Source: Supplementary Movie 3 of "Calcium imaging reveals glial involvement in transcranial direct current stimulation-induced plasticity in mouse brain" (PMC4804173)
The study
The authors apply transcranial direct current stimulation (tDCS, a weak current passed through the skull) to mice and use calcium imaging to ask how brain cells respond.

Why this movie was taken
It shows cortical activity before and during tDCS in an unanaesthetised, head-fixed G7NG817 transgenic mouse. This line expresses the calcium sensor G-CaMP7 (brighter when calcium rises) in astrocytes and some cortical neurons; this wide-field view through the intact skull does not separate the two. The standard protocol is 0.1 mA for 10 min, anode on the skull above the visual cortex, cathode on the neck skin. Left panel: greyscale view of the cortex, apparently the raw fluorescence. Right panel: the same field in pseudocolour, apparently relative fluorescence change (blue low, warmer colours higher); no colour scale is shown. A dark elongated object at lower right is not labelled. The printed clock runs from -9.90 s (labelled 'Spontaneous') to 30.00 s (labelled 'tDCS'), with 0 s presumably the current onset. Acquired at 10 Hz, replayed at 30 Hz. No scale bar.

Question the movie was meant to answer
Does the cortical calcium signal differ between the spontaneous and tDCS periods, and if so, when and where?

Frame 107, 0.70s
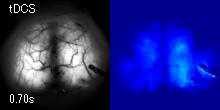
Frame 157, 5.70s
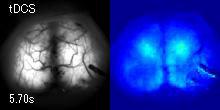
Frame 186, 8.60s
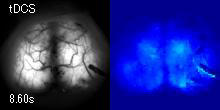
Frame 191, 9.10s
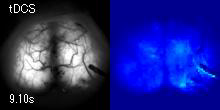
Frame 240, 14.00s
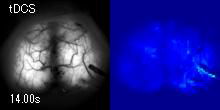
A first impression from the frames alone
Fast bursts and slow elevation have different maps: bursts are focal and paired, slow phases diffuse. Seen: the fast rises (frames 107, 157-160, 242, 342-343) all bring up the paired medial foci. In the frames between or after bursts (115, 251, 331, 354) the foci weaken or blend into broad cortex, and posterior cortex is relatively stronger. At 23.1 s the foci hardly stand out, then they re-emerge at 24.2-24.3 s on a still-high background. Inference: the pooled signal may contain two spatially separable components, perhaps neuronal bursts in particular areas and a more even astrocyte component. That would allow partial separation of cell types without a cell-specific sensor. Sensor decay, neuropil spread and blood volume could also blur foci after each burst.

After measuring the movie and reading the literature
Some brief calcium flashes form paired patches
In one awake mouse given weak brain stimulation, 4 of 15 fast calcium rises were clearly concentrated in a matched pair of patches on the two sides of the cortex, one of them almost independent of the broad slow surge beneath it, but most fast rises were broad, and which cells made either pattern was not tested.

Cell type was never tested here: it needs cell-specific sensors, an awake knockout and movement records, none available. The general rule also fails its count. Of 15 fast rises during stimulation, only 4 were clearly focal in both hemispheres, and only one exceeded a twofold focus-to-back ratio on the two-side average.

Something real remains. At 24.3 s a matched pair of medial patches brightened by +28 and +43 on the 0-255 index, while posterior cortex rose by about 2. Unsaturated grey pixels agree: +6.2% against +0.6% on the left. Maps at 0.4, 14.3 and 24.3 s correlate 0.79-0.92, and the 24.3 s map is nearly unrelated to the background just before it (r=0.14). The focal excess of three bursts halved in 0.3-0.5 s, whereas the surge stayed above half maximum for almost five seconds.

The contrary evidence is substantial. Fast steps near 18.5 and 20 s are broad. The slow decline from 7 to 13 s keeps the foci. The only slow rising window was focal. Fast and slow windows do not differ significantly (p=0.17); a shift test gives p=0.0135, but mainly through three events. Residuals keep shrinking to four components, so two fixed maps are too few. A delayed copy of the focus explains 96% of left posterior variance and fails convincingly only at right posterior at 24.3 s.

Other movies help a little. One tail pinch, in an anaesthetised mouse, starts with a paired focus and becomes a broader surge. The one knockout movie keeps fast transients without the surge, but none of five mapped transients has clear foci.

Are the bursts neuronal? Their speed suggests it. Yet the paper's Fig. 2 finds no change in neurons or neuropil during stimulation, and astrocytes can also peak quickly. Those data come from anaesthetised mice, and Fig. 2 from another cortical region, so the question stays open. I favour several regional signals with differing timing, cell type unknown. Movement is an untested possibility.

The paper sorts events by duration and cell type but does not map bursts against surges; its stills and regions of interest miss the foci, and Supplementary Figs 5 and 6 show only traces. A review of the same mouse line, opened, describes the slow global astrocytic response. What is left as new is small: a few focal bursts in one mouse.

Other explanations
1. Reader's reading, two fixed maps: focal neuronal and diffuse astrocytic (about 15%). For: NMF rank 2 gives such a pair. Against: rank 2 insufficient; 4 of 15 fast rises only; broad map pulled by the anode hot spot.
2. One pattern with area-specific delay (about 20%). For: filtered left focus predicts left posterior, R2 0.957, and 14.0-14.35 s (21.0 predicted, 22.7 seen). Against: 23.9-24.4 s predicted +8.8 (L), +17.4 (R), seen +2.4, +2.6; residual change -14.6 (R, SD 6.4), only -7.3 (L, SD 6.2), -1.6 lateral (SD 4.9). One event, convincing only at right posterior.
3. Blood volume as the main cause of bursts (about 10%). Against: fast onset; vessel/parenchyma ratio similar for fast (0.84-0.85) and slow maps (0.79-0.84), a weak test.
4. Display or motion (under 5%). The threshold exaggerates early isolation, and the grey right focus saturates; unsaturated left grey pixels reproduce three bursts; shift at most 0.1 px; at most 2.3% of pixels clip.
5. Electrode effect making the foci (under 10%). Foci are bilateral and off the anode; the right posterior hot spot beside it is probably electrode-related and biases right-side ratios.
Percentages are judgements and rivals overlap.

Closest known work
NEAREST: PMC4804173 (source, opened): same recording; long vs short events and two-photon cell types. Left as new: only that a few fast bursts here have a paired focal map unlike the surge.
PMC9975744 (opened), review on the same line: slow global astrocytic response to tail pinch and tDCS, anaesthetised oscillations largely neuronal; passages read contain no burst-versus-surge maps.
PMC10278990 (opened): locomotion, astrocyte rise seconds after the neuronal; two-photon S1, no tDCS.
PMC10089924 (opened): noradrenaline and arousal drive astrocyte calcium, dissociated from local neurons; visual cortex.
PMC6981284 (opened): air puff raises astrocyte calcium; two-photon.
PMC6727068 (opened): pulsed current, astrocytes alone or with neurons by intensity; two-photon.
PMC7179949 (abstract only): spatial demixing of wide-field data by region.

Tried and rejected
- High/low-pass split: same slope 1.08, maps r=0.83: no separation.
- Two-part NMF: looks right but rank 2 is insufficient and the anode hot spot pulls the second map; not used as unmixing.
- Fast-vs-slow window comparison: p=0.17; shift null p=0.0135 driven by about three events.
- Slow-rise control: only one slow rising 1 s window, so "slow rises are diffuse" could not be tested with that rule.
- Knockout SVD dominated by printed text; replaced by masked event maps, 0 of 5 with clear foci; dim 8-bit panel limits sensitivity.
- Pre-tDCS event near -5 s: uneven, stronger on the right, left posterior/lateral gain exceeds left focus; not a paired focal burst.
- Motion, duplicate frames and clipping do not explain the bursts.
- Literature searches found no such map comparison; not proof of absence.

